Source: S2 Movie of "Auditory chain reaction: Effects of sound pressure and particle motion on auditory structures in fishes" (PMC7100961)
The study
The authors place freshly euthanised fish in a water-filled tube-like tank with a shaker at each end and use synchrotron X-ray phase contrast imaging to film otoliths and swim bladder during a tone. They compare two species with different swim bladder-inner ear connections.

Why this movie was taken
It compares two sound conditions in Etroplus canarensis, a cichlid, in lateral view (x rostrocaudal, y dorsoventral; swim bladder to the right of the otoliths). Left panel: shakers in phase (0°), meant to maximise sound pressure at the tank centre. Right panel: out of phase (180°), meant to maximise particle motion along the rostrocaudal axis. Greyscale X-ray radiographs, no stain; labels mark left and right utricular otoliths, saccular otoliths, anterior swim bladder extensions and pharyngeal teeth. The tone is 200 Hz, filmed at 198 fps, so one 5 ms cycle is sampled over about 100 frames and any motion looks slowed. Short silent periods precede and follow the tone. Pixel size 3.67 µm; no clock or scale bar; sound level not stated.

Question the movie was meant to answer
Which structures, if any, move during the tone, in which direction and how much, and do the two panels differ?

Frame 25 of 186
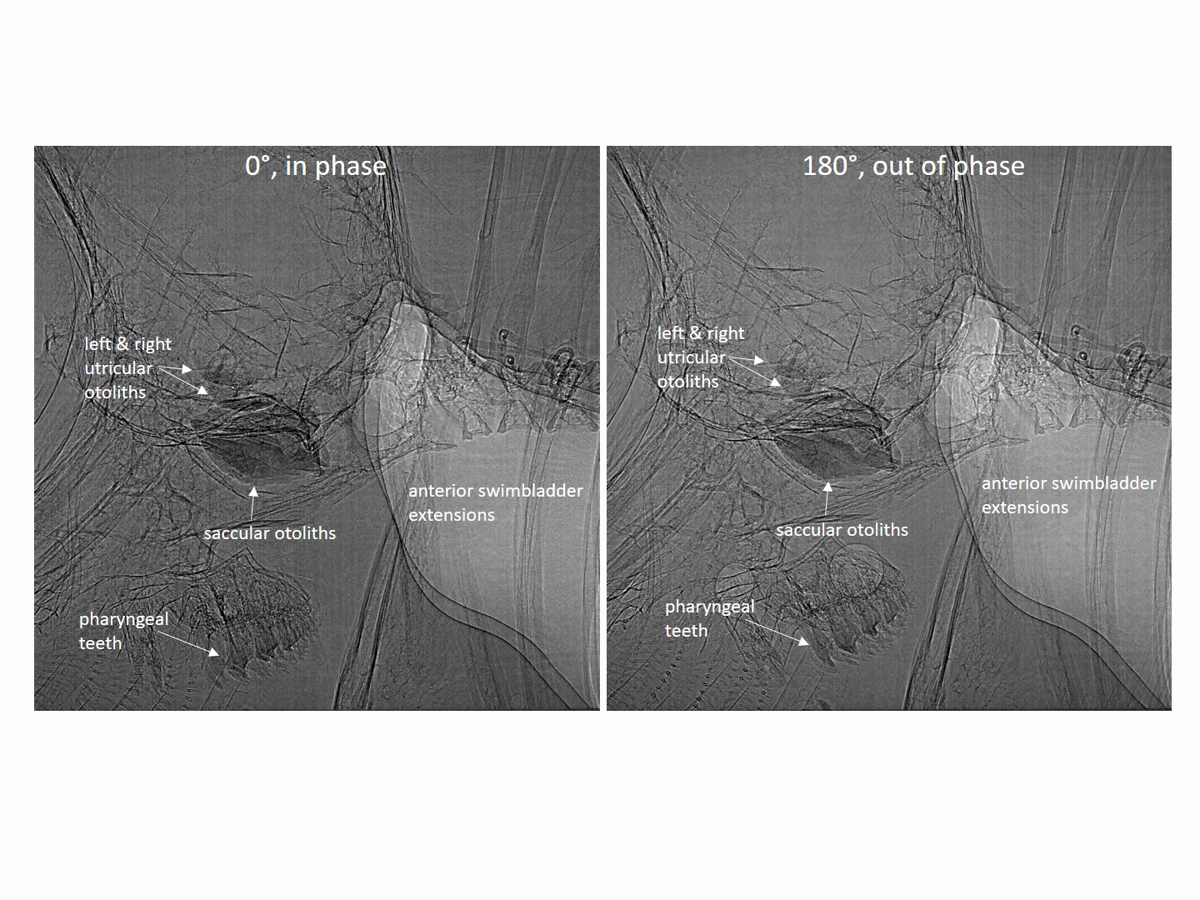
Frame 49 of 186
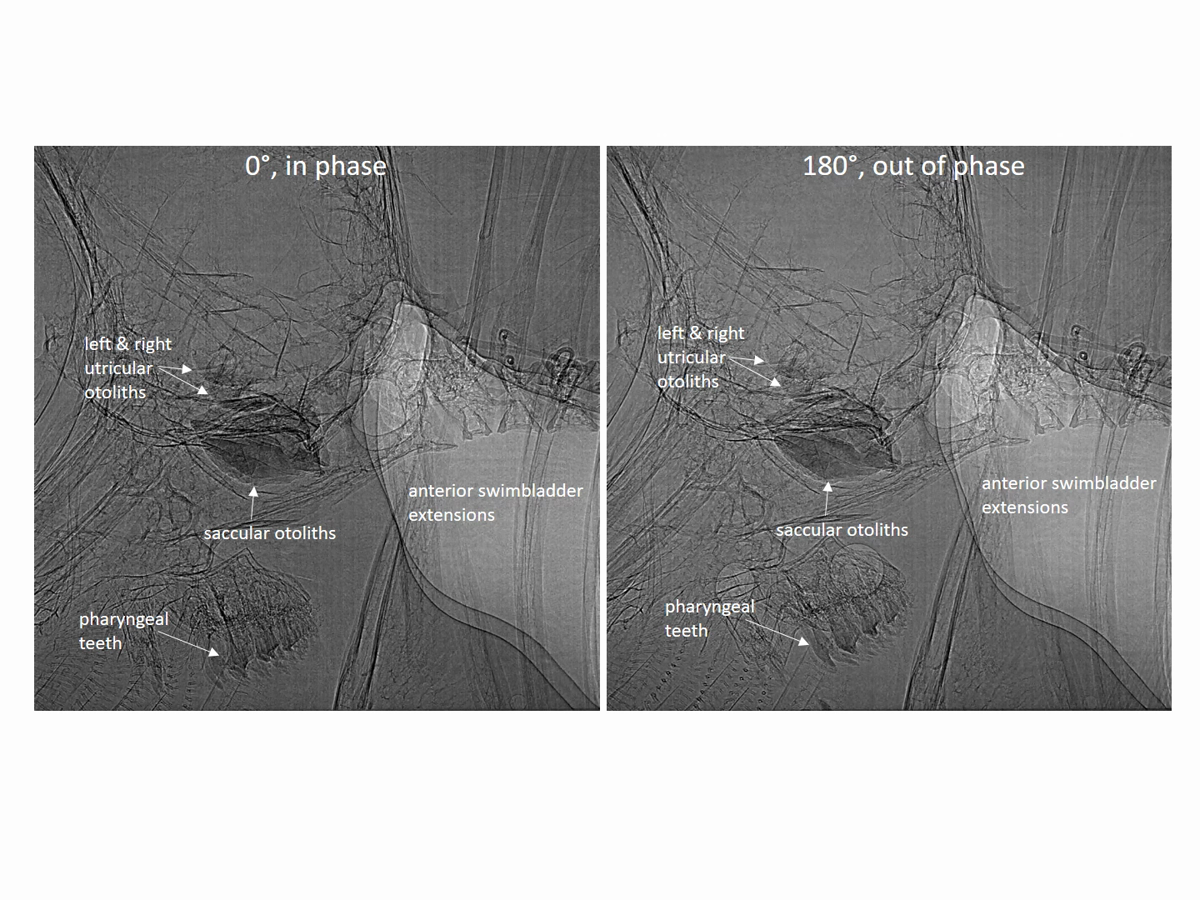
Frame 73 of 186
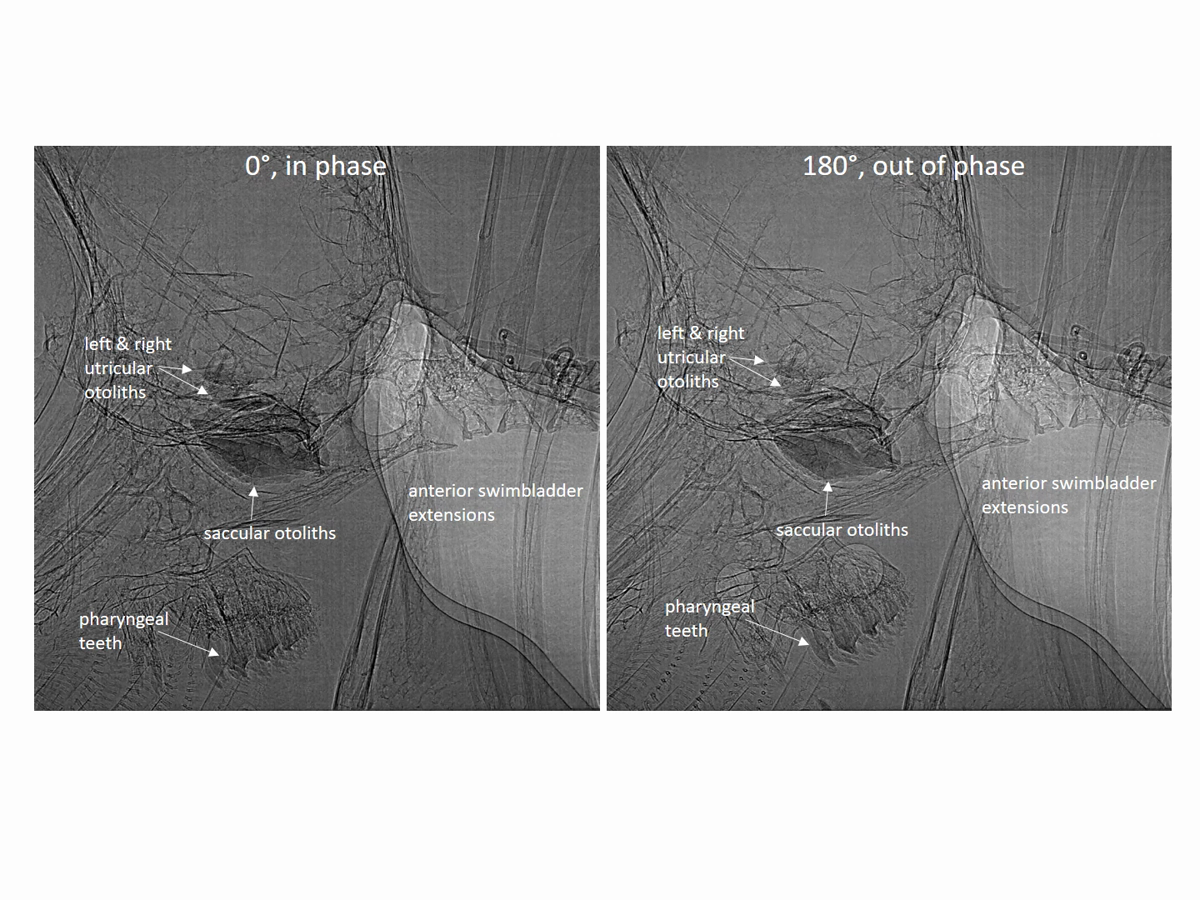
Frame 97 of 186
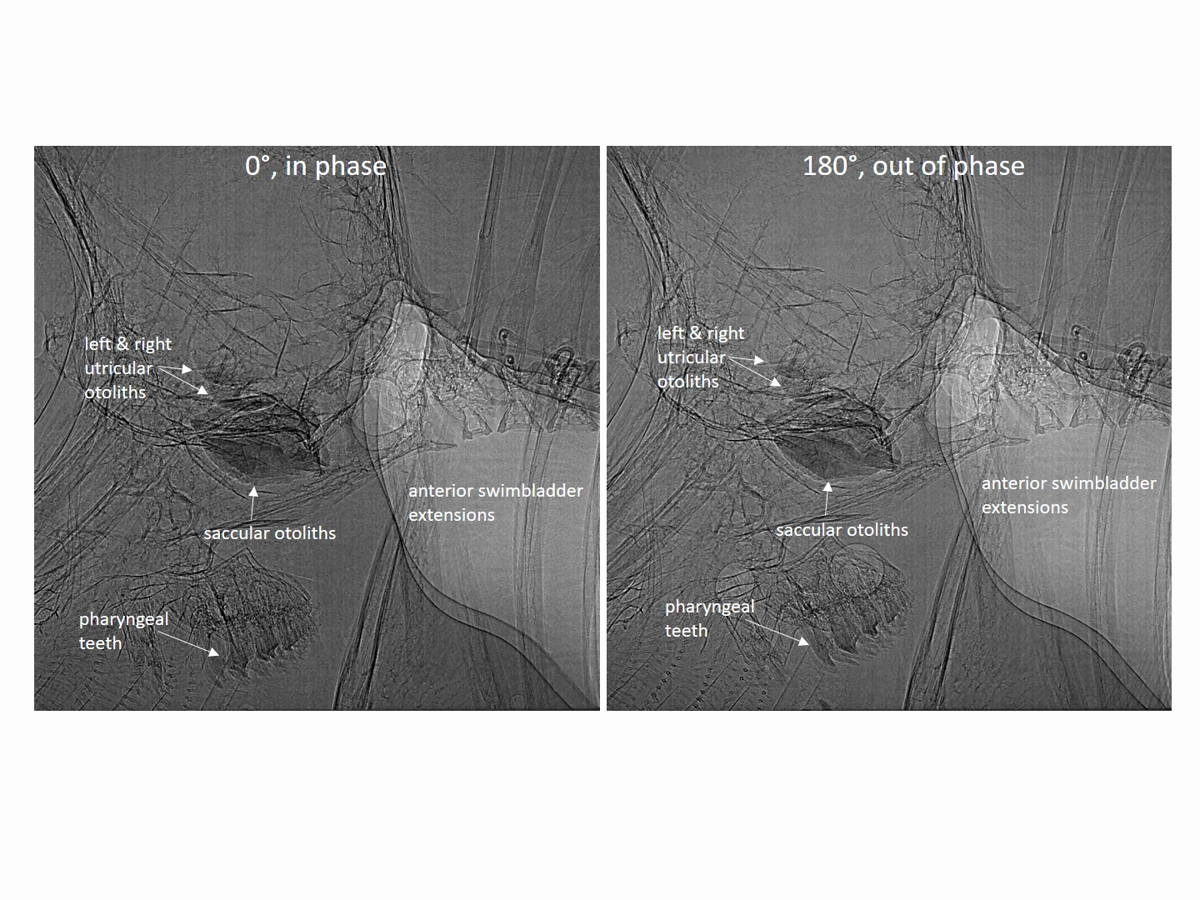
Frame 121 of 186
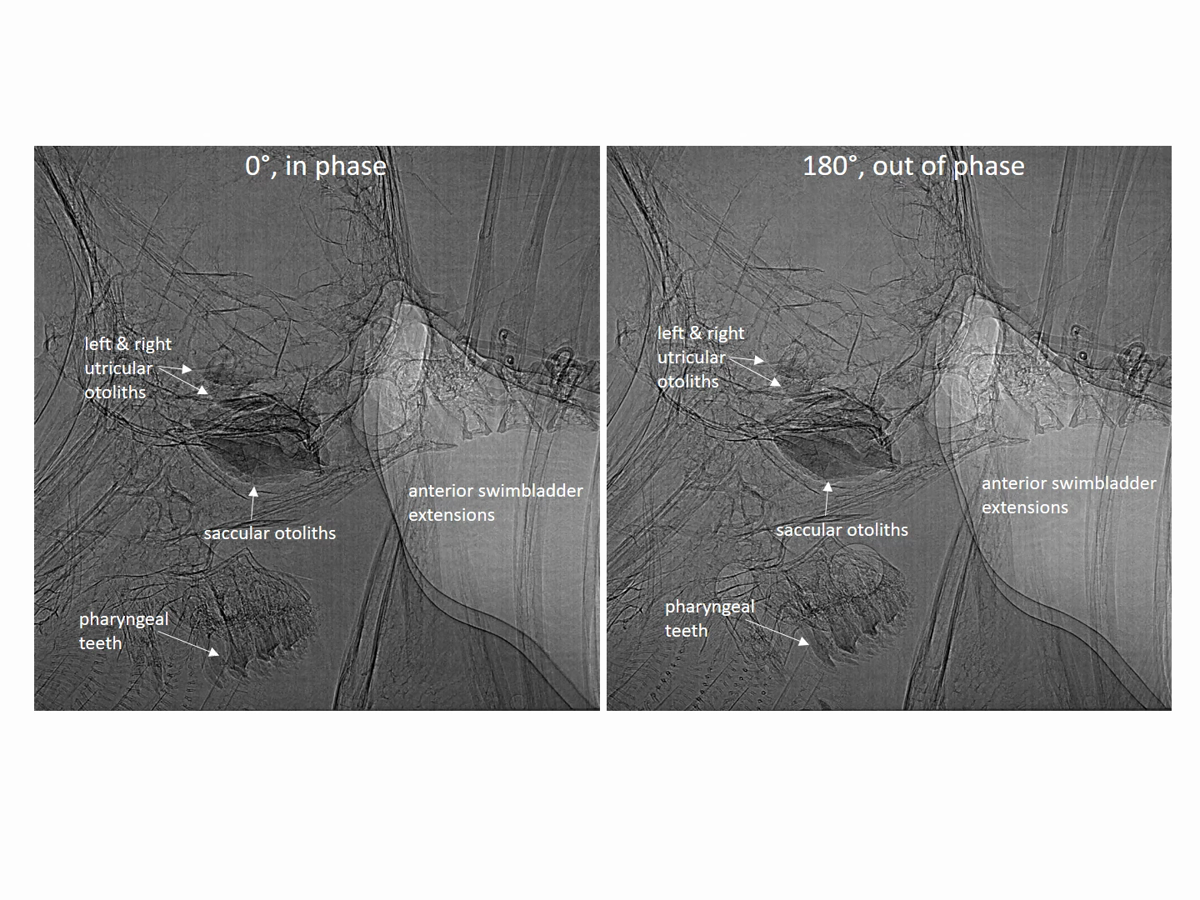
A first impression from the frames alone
Under pressure the utricular otoliths swing against the skull more than the saccular otoliths do. In the frames, as measured in the notes, the utricular otoliths swing obliquely by about 9 µm relative to the skull, while the saccular otoliths slide by only a few micrometres. Utricular backward motion coincides with forward motion of the extension fronts. In E. maculatus an extension pad lies near a recess behind the utricle (established, PMC3720219). It is inference that the bladder drives this swing. If it does, the utricle could be a major pressure receiver in this cichlid. The smaller mass and looser suspension of the utricular stone, or the shape of nearby bone, could also explain it.

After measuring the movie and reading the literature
Utricular ear stones swing most, front to back
When sound pressure makes this cichlid's swim bladder vibrate, the small utricular ear stones swing front to back against the skull much further than the large saccular stones, though the saccular stones move more up and down in the same film; the movie's authors already plotted and explained the main result.

Gas-filled extensions of this cichlid's swim bladder reach forward to the ears. Do they move the utricular stones more than the saccular stones? Along the head axis, yes; vertically, no.

In the in-phase panel both utricular windows out-travel both saccular windows front to back in 9 of 9 cycles, 1.15-1.94 against 0.08-0.19 pixels peak to peak relative to skull. Vertically the order reverses in 9 of 9 cycles: saccular 0.63-0.86, utricular 0.14-0.42 pixels. The saccular stones are therefore not quiet; they move on another axis. Much of the reader's oblique swing is vertical motion of the whole head. Absolute size is uncertain, since bone shadows overlap the stones and methods give 7 to 40 µm peak to peak, but the swing shows in raw kymographs.

Out of phase, bone moves 0.24 pixels while the utricle departs from it by under 0.1, no more than a saccular margin or a bone control. Both other Etroplus movies repeat the larger horizontal utricular motion in phase (2 of 2), and S3's excess disappears out of phase. The S3 windows were chosen on the moving texture, and label-based windows had shown little.

The first reader paired backward utricle with forward extension fronts. This holds at mid-height in 2 of 2 lateral movies. The upper front instead moved with the utricle in S2, but not at the spot tested in S1. So the bladder does not act as one piston, and the coupling patch is not identified.

The bladder is the likeliest driver because wall oscillation and utricular excess come and go together. That is correlation. Gas was not removed, maculae and nerves were not recorded, and these movies cannot test it. The fish were dead, levels were far above natural, and hearing thresholds in a sister species suggest little bladder effect at 200 Hz. Mass or suspension may add to the difference, though the still lighter lagenar stone hardly moves. A large hearing role for the utricle is untested.

The main result is in the source paper. Fig 6 plots this view and says the lapillus moved more than the sagitta; Figs 5 and 7 give other views. The text reports 1.2-8.7 against 0.6-2.2 µm, a flow route through the recess behind the utricle, and a swinging lapillus. Fig 7 and S2 Fig already show vertical sagitta motion, and S1 Fig shows opposed wall motion. A 2018 study saw utricular swinging and vertical saccular motion in E. maculatus; the anatomy dates from 2013. It is a sound but known observation.

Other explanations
1. Mass or suspension alone: may explain why the utricular stone answers more, but not why the excess vanishes when the head moves 0.24 px (3 µm) out of phase. Limit: the in-phase drive is much stronger and its local motion unknown. The lighter asterisci (0.20 mg against 0.33-0.43 mg lapilli, 1.86 mg sagittae) show little motion in the paper. As sole cause 0.10.
2. Whole-head or residual particle motion in phase: bone moves vertically 0.30 px (4 µm) in S2 and 0.39 px in S1. Saccular vertical relative motion could partly be inertial lag behind this. It does not readily give a rostrocaudal utricular swing, since bone x is only 0.08 px. 0.08.
3. Overlap or tracking artefact: changes size two- to six-fold between methods, but 9 of 9 cycles, the kymographs and S1, S3 agree on the ranking along the head axis. As full cause 0.02.
4. View: lateral projection hides sagitta tilt; Fig 7 and S2 Fig show it. This exaggerates the contrast; partly true.

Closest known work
PMC7100961, the source (opened): same ranking, swing, phase statement, mechanism and proposed deflation test. What is left: only the skull-referenced vertical ranking and the pairing of wall patches with the utricle.
PMC5814409 (opened, passages): E. maculatus, one-speaker tank; utricular otoliths along x with slight swinging, saccular otoliths mainly vertical. Same axis split as here; differs in not separating pressure from particle motion.
PMC3720219 (opened, passages): extension pad near the recess behind the utricle, parallel input suggested; anatomy and hearing thresholds, no motion.
PMC8778803 (opened, passages): 4D imaging, otophysan saccular rotation; no cichlid.
PMC3413697, PMC3999956, PMC3698489: search results only, not opened.

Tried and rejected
First fit locked on a wrong 16.5-frame period. Large windows dilute the utricle with bone; patch matching between opposite phases likewise gives small shifts. Line tracking failed for ventral wall, oblique bone and ventral saccular edge (R2 near 0), so those were not used. Earlier S3 windows marked by labels gave near-zero utricular motion (0.06 px; utrL and masked points) and were replaced by windows on moving texture, chosen after seeing the flow map, which favours a positive result. Upper-wall agreement with the utricle failed in S1. Absolute comparison with Fig 6 fails: the movie's sound step is unstated and its skull and out-of-phase amplitudes are several times the plotted ones.

